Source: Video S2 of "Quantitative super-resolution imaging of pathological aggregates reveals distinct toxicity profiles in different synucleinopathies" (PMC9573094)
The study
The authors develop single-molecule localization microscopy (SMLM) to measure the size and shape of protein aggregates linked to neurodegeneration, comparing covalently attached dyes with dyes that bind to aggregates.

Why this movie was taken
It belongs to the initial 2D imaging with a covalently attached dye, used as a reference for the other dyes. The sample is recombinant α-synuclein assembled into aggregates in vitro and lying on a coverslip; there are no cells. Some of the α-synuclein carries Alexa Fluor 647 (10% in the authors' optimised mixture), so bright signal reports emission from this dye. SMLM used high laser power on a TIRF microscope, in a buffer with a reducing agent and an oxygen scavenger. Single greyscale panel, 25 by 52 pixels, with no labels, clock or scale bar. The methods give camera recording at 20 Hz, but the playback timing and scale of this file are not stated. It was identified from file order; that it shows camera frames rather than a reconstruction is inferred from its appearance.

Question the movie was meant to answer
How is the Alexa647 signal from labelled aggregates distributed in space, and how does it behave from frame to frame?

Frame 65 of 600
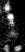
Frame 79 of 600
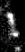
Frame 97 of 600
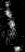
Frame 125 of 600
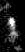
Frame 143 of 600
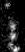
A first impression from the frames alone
Third-stretch bursts occur at two lateral positions about a spot width apart, suggesting a bundle, fork or crossing. Seen: at about the same level along the band, the compact peak is on the dark-flank side at frames 69, 79 and 120 and on the opposite side at 530. Both sides are lit as two 'feet' at 52. The diffuse glow fans out at 342 and 359, whereas the mid-band and neighbour sites stay one spot wide. Inference: emitters separated laterally by about a spot width cannot all lie on one roughly 10 nm fibril running along the band. Two fibrils side by side, a splayed or branched end, or a second aggregate crossing the first could explain this. One arm would continue to the patch. The dark-flank arm points roughly toward the far spot, although no clear emission fills that gap, so this link is a guess.

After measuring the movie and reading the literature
Labelled protein fibre ends in a fork
Near its lower end one glowing α-synuclein aggregate stops being one fibre wide and its light spreads into two legs, most simply because two fibres meet or cross there, as is common in such preparations.

The sharpest test of two lateral burst positions came out against the first reader: of 23 clean on/off steps at the fork, none lies on the left leg. What survives is a steady widening of one aggregate.

The aggregate is a thin blinking stem that, near row 32, ceases to be one fibre wide. In 30 windows of 20 frames, the light at rows 33-35 is broad in 26, against one or two on the stem. Two comparable peaks can be fitted in 27 of 30 and are statistically preferred in 19; one broad peak is preferred in 7. In the whole movie the peaks are 3.5 pixels apart, with a bootstrap range of 3.35 to 3.8, and sharpening four projections gives an inverted Y. A simulated straight fibril, compressed in the same manner, did not widen.

The right-hand bursts at frames 67-83 and 116-126 are real, stationary and nearly spot-sized. The left-hand burst at 530 is not their partner: it lasts four frames, moves, is too wide, and is followed by a larger blob further left. A drifting labelled particle is my inference. The remaining bursts lie along an oblique line leading toward the lower-left patch, with no support for a link to the far bright spot.

The simplest cause is that two fibrils meet or cross, or a side arm is attached, at about 75%. A simulated Y places its peaks close to the real ones, but I drew it from the deconvolved image, so this is partly circular; a simulated hook and the crossing I drew fit worse. The two feet also rise and fall together more than stem pairs do (0.52), so independent emission is not shown. Parallel bundle and defocus are less likely but not excluded. Contact, crossing and true branching are untested and cannot be told apart here.

None of this is surprising. Fig S5A, tied to this movie, shows a Y/X junction and a side arm in the same type of sample, and Fig S3C shows crossing labelled fibrils. Of two other movies opened, the ProteoStat one has side arms and the 3D Alexa647 one does not. The paper does not discuss forks in the passages I read. Earlier dSTORM of labelled α-synuclein reports fibre crossings (PMC4841506), and high-speed AFM of another amyloid shows that apparent branches can be ends resting on neighbours (PMC2951901). The feature is probably real, and ordinary.

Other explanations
1. One curved or hooked fibril along the burst line, with the left foot as blur: about 12%. For: all fork bursts lie near one oblique line, none on the left leg. Against: a simulated hook puts peaks at 13.5-13.8 and 16.3-16.5, not at 10.8 and 14.3 (one hook shape tried).
2. Parallel two-fibril bundle: about 5%. For: two peaks. Against: stem single-width above row 30, bursts oblique. Not simulated.
3. Out-of-focus or lifted end: about 5%. For: one wide peak preferred in 7 of 30 windows. Against: burst sigma at the fork (2.0) equals the stem (1.9), though both exceed the isolated far spots (1.63).
4. Compression or display artefact: about 3%. For: 8-pixel blocking exists in x (20 and 23 vs neighbours 16) and row 32 is a block edge. Against: gradual widening over rows 29-35; simulated JPEG did not make it. At quality 10 a single line gave spurious separations up to 1.6 px with sigma 1.8, still below the real 3.5 and 2.9.
5. Drift: negligible. The (11,22) site shifts 0.5 px in x and about 1 px in y over 600 frames.

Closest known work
Nearest: PMC4841506 (passages opened): dSTORM of Alexa532-labelled αS fibrils in vitro, stating a complex network with fibre crossings. Same protein and method class; dye differs. Nothing is left as new beyond one more instance.
PMC9573094 (source, opened): Fig S5A plots forked and crossing Alexa647 αS aggregates; this crop not located.
PMC2951901 (passages opened): high-speed AFM of lithostathine; growing ends attach to the side of another fibril and look like branches. Different protein; shows why a fork is not proof of branching.
PMC3323903 (passages opened): TEM of dye-labelled αS; labelling allows fibrils; no forks in passages read.
PMC11299178 (passages opened): ThT SMLM of αS fibrils; no forks in passages read.
PMC12203585 (search opening only): secondary nucleation in huntingtin by AFM.

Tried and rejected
Frame 530 as the opposite-side emitter: it moves and is wide. Link from right leg to far spot: no bursts fill the gap and right-side bursts go up and right to (17.9,33.2). Independent blinking of the two feet: correlation 0.52, rejected as evidence. Bursts on the left leg: 0 of 23. A crossing drawn through the burst line: poor fit. Locating the crop in Fig S5A: no match by eye. First deconvolution attempt failed on a library argument, redone in a check. A check steps kept clipped pixels; repeated clip-free in a check with the same line.

